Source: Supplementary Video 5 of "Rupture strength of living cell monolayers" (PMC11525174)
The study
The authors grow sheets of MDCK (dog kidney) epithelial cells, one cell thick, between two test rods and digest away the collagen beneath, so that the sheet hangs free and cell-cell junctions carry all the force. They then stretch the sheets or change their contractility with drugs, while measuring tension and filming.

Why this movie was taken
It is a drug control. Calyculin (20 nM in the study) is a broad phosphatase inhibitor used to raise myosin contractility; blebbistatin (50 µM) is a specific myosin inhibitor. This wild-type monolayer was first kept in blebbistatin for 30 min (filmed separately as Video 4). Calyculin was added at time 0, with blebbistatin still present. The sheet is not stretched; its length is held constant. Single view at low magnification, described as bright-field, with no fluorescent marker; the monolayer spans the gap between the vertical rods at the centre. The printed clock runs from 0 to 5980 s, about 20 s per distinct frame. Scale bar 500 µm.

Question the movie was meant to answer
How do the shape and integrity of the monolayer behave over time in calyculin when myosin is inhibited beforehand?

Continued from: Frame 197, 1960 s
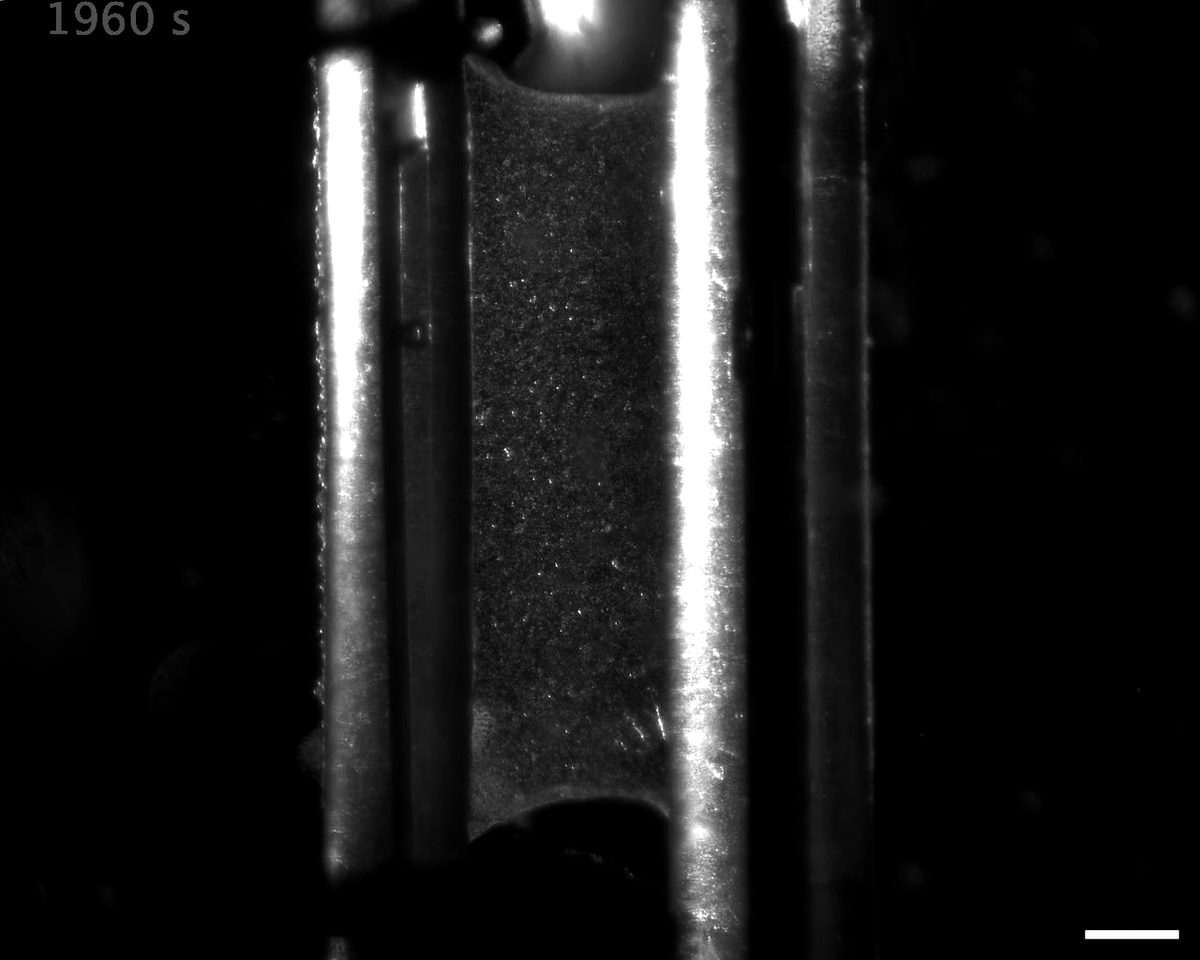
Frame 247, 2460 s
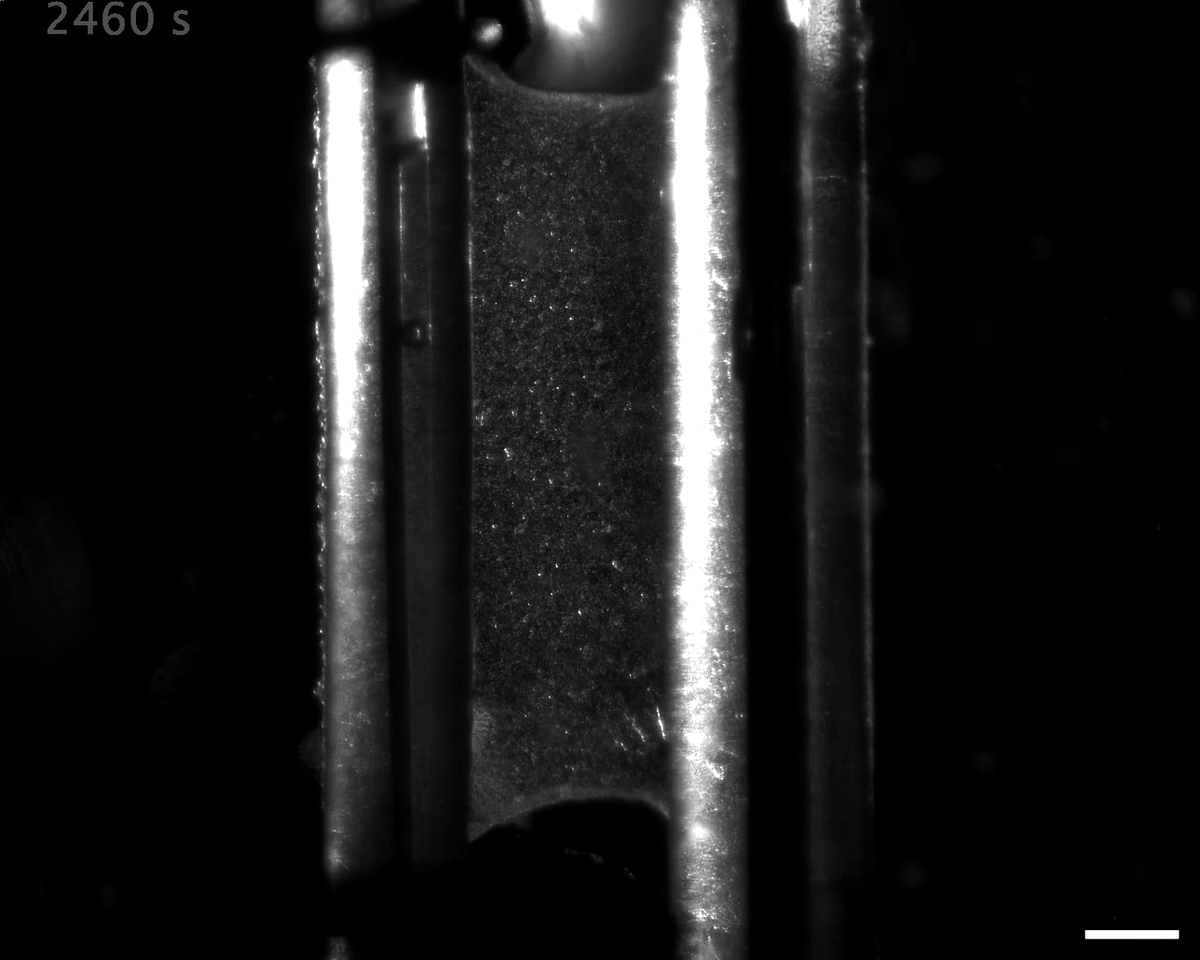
The monolayer stays cohesive and does not contract through 41 minutes of calyculin. Its outward relaxation continues but slows: over these 500 s the free edges move out by 3 to 4 µm, about 0.3 to 0.6 µm per minute, roughly half the earlier pace. The scattering spots keep their neighbours while spreading along the rods by about 0.2%, and attachment along both rods is unbroken. A decelerating creep is what a viscoelastic sheet would show as residual tension runs down toward a new balance, rather than junctions failing, which might be expected to yield faster with time.

The cells also give no sign of rounding up together, a response calyculin often provokes in other adherent cells: bright scatterers do not multiply across the sheet, and its texture does not coarsen. That rounding depends largely on myosin, so its absence fits continued blebbistatin block. Finer changes in junctions or keratin would still be hidden at this magnification.

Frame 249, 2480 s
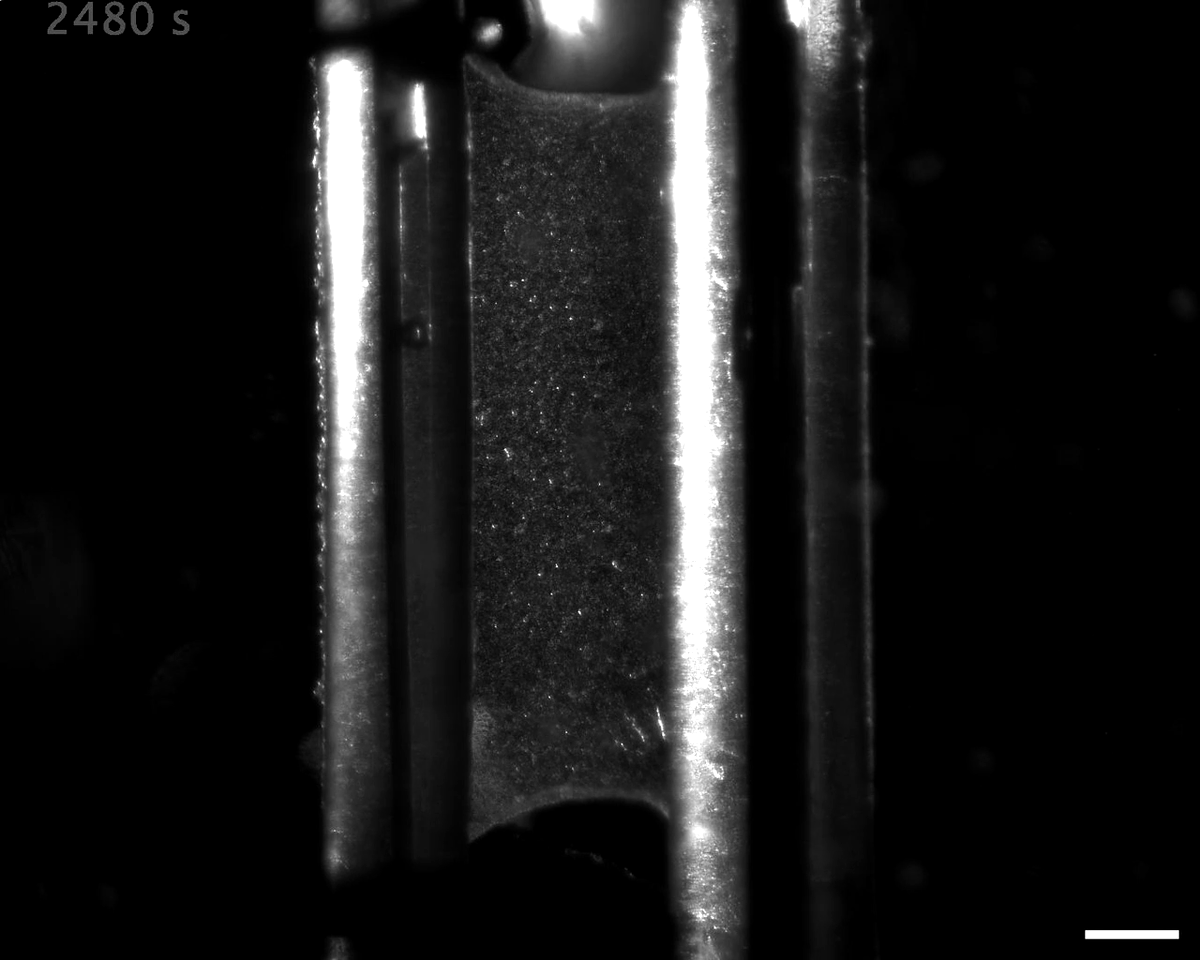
The monolayer does not visibly change in these 20 s: its cells stay joined to each other and to both rods, both free edges keep their curve, and the scattering spots hold their arrangement.

So short an interval says nothing new about slow creep or gradual drug action. It is a test only for fast events. If a junction line had torn under load, the neighbouring cells would probably have recoiled within seconds and opened a gap, and neither is seen here. The sheet at 41 minutes of calyculin is therefore still in a quiet mechanical balance, consistent with blebbistatin keeping myosin from pulling. Phosphorylation-driven changes at single junctions or in keratin could still be under way below the resolution of this view.

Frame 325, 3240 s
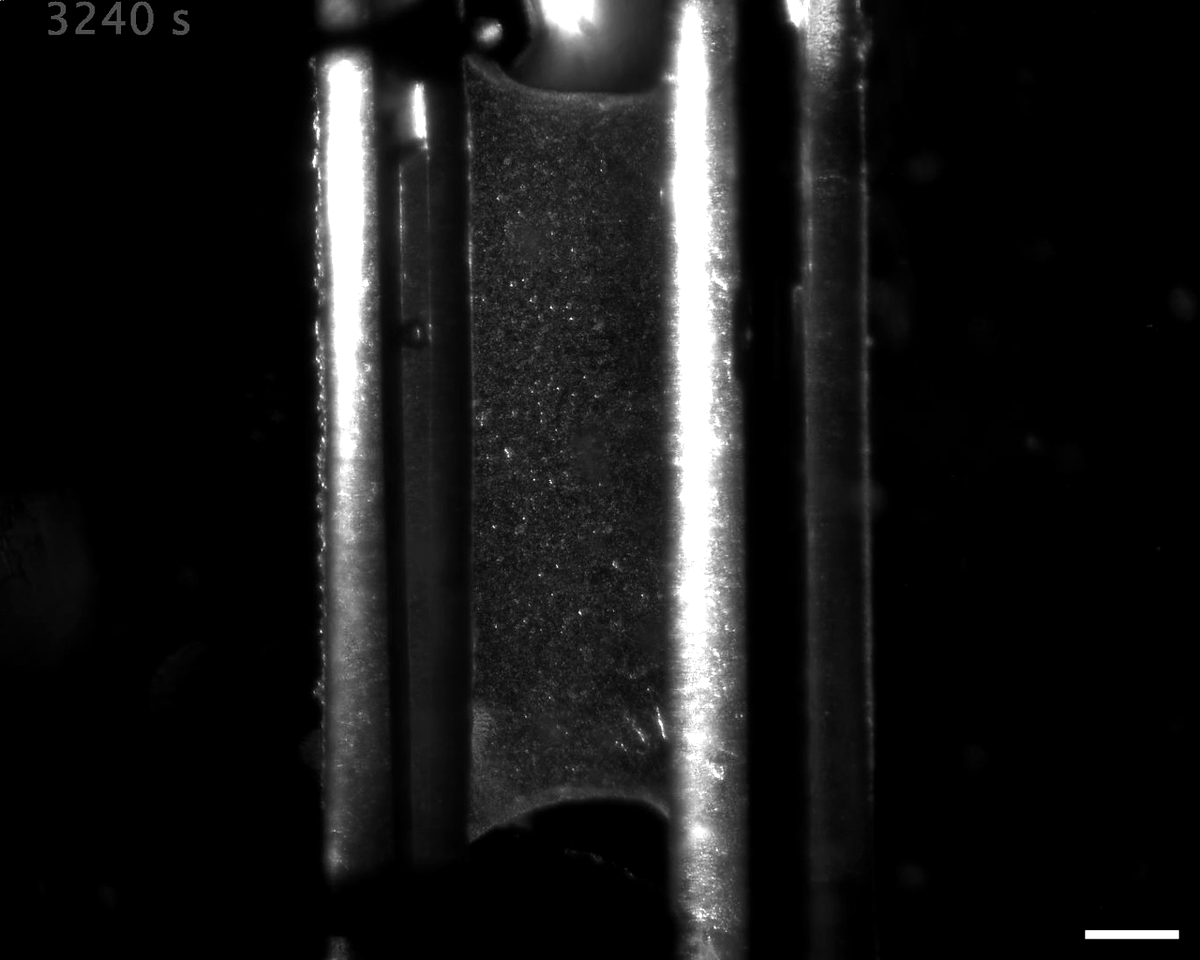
The monolayer stays cohesive and does not contract as a whole through 54 minutes of calyculin, and its relaxation is nearly spent. Over nearly 13 minutes the free edge near the oblique streaks hardly moves, while the opposite edge creeps outward by only 3 to 4 µm. The scattering spots keep their neighbours, spreading along the rods by less than 0.2%, and no gap opens between cells or along the rods. The cells have probably come close to a new balance in which little tension remains to be lost.

The oblique streaks beside the rod keep essentially the same length and brightness. If they are folds, nothing has pulled them flat. In the study's film of calyculin alone, this is about when the sheet began to bow lastingly inward. From here on, therefore, quiet is stronger evidence that blebbistatin is holding contraction back, though the comparison rests on one sheet of a different shape.

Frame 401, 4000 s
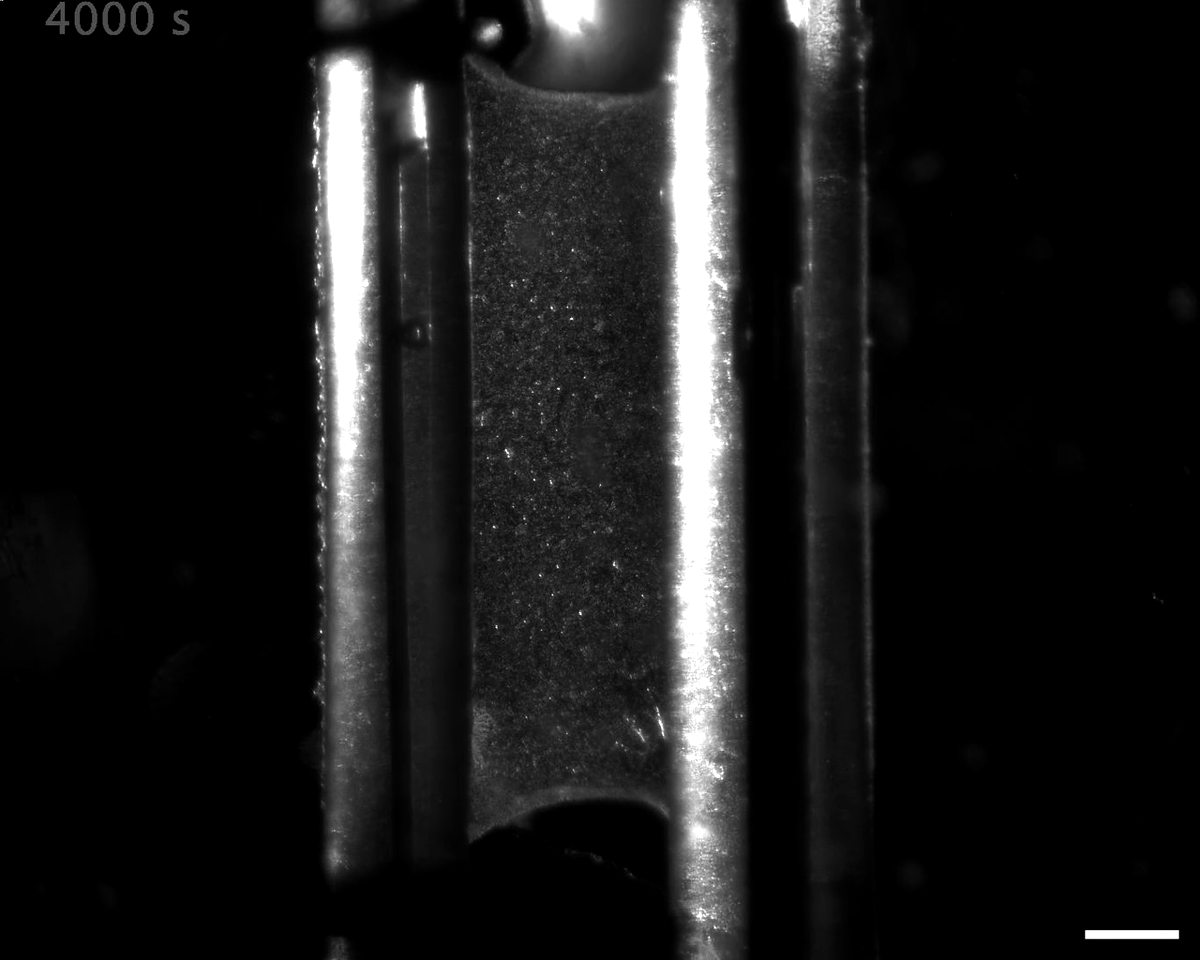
The monolayer remains cohesive and does not contract through nearly 67 minutes of calyculin. Over almost 13 more minutes its free edges move outward by only 1 to 2 µm and the scattering spots spread along the rods by less than 0.1%, so relaxation has all but stopped. The cells stay joined to each other and to both rods.

The oblique streaks near the rod persist with nearly the same shape and brightness. Beside the other rod, a finely ribbed patch grows a small bright loop at its end nearer the free edge. This may be a shallow wrinkle deepening where the tissue is locally slack, though a slight tilt of the sheet could brighten it too.

In the study's film of calyculin alone, the free edges were by now drawing steadily inward, one by more than 50 µm. The opposite behaviour here supports blocked myosin. A sheet whose junctions were steadily weakening might be expected to yield faster with time, so this steadiness also suggests that adhesion and keratin bear whatever small load remains. How much load they could bear is not tested, because the sheet is not stretched.

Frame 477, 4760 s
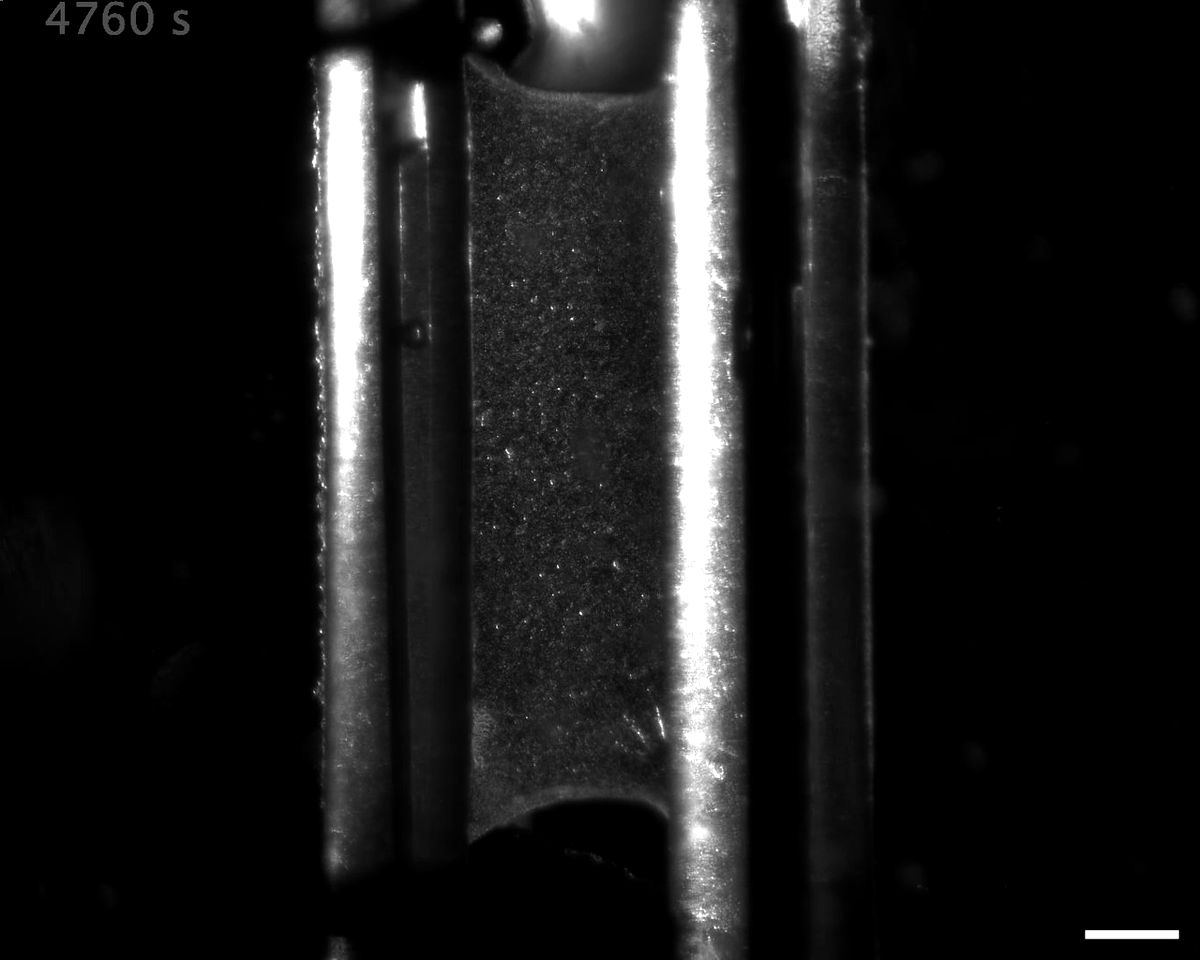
The monolayer stays cohesive and does not contract appreciably through 79 minutes of calyculin, by now nearly two hours into blebbistatin. Over these 13 minutes its outward relaxation ends: both free edges drift back inward by just under 2 µm, a small fraction of a cell width, and no gap opens between cells or along the rods. So small a reversal need not mean that myosin is pulling again; the sheet as a whole does not shorten measurably along the rods. The oblique streaks persist with little change, so the tissue near that rod is not being pulled flat.

The brightest scatterers in the middle of the sheet keep their spacing. Their persistence makes most of them unlikely to be cells rounded for division, which in MDCK cultures usually lasts about an hour or less; shed cells or debris resting on the sheet are more likely. They therefore work as passive markers, and their fixed spacing argues against flow within the tissue. In the study's film of calyculin alone, by this time one free edge had pulled in by about 50 µm and the other by more than 100 µm, and one corner was coming off its rod.

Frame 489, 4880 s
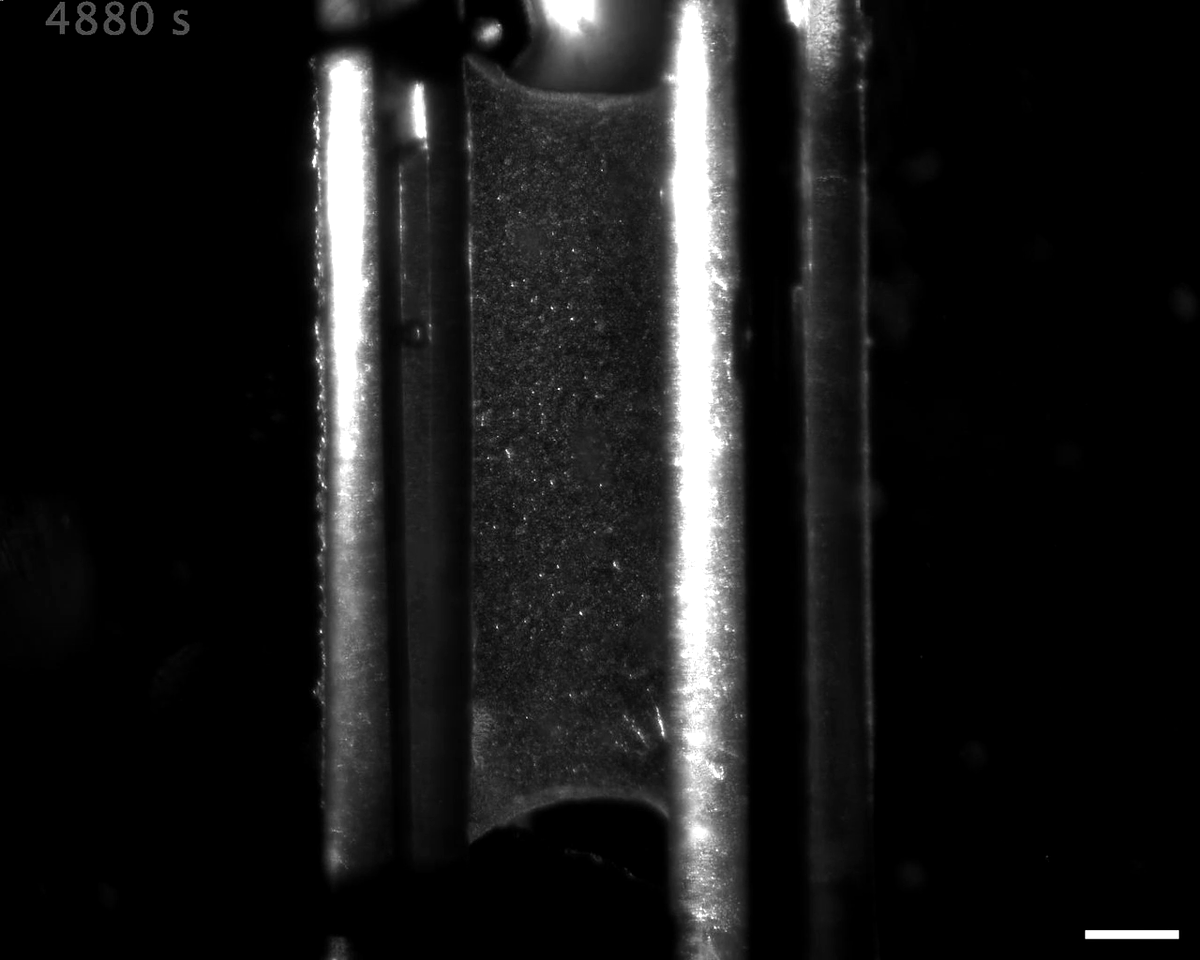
The monolayer does not visibly change between 79 and 81 minutes of calyculin: its cells neither contract together nor part. Both free edges keep their curve, the scattering spots hold their spacing, and the sheet stays attached along both rods. Two minutes is too short to test slow creep, but it shows no sudden tear or recoil late in the treatment.

A small, finely ribbed patch of the sheet beside the other rod, near the same free edge as the oblique streaks, also persists unchanged. The ribs may be shallow wrinkles where the tissue is locally slack, which low myosin tension would allow to remain, though texture at the attachment margin could look the same. Either way, the cells are not pulling this region into a new shape, consistent with blebbistatin still limiting force.

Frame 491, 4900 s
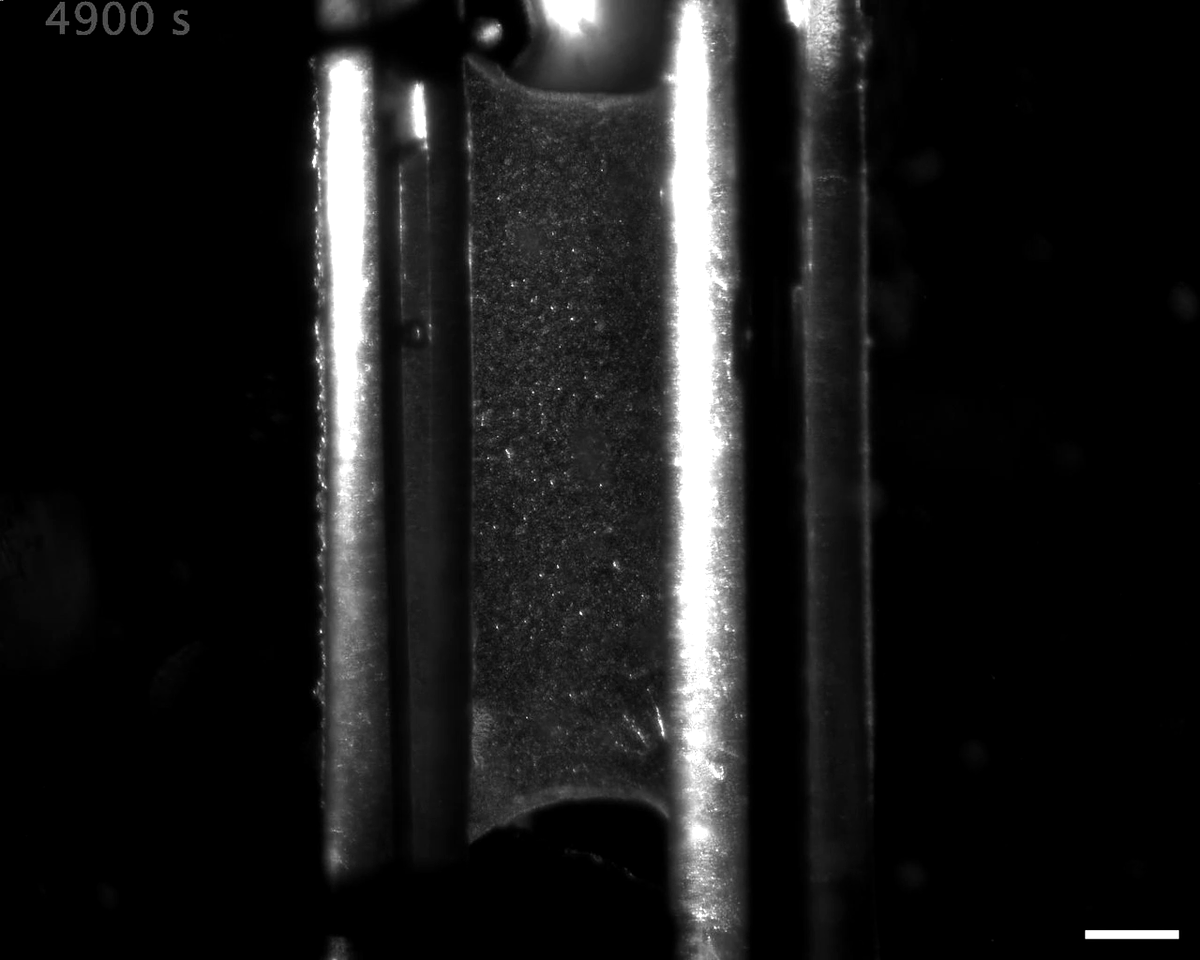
The monolayer does not visibly change over these 20 s: its cells stay joined to each other and to both rods, the scattering spots keep their spacing, and neither free edge moves. At nearly 82 minutes of calyculin this again excludes only a sudden tear or recoil. It adds nothing about slow drug action.

The cells along both free edges form a rim that scatters about twice as much light as the interior. The tissue may be thicker or slightly curled there. In other epithelia, cells at a free edge often assemble an actomyosin cable that shortens like a purse string; in wounded MDCK sheets, blebbistatin stops such closure (PMC3215179). Whether these cells have a cable cannot be told without an actin or myosin marker, but the steady curve shows no net shortening of the rim, as expected if blebbistatin still limits myosin there too.

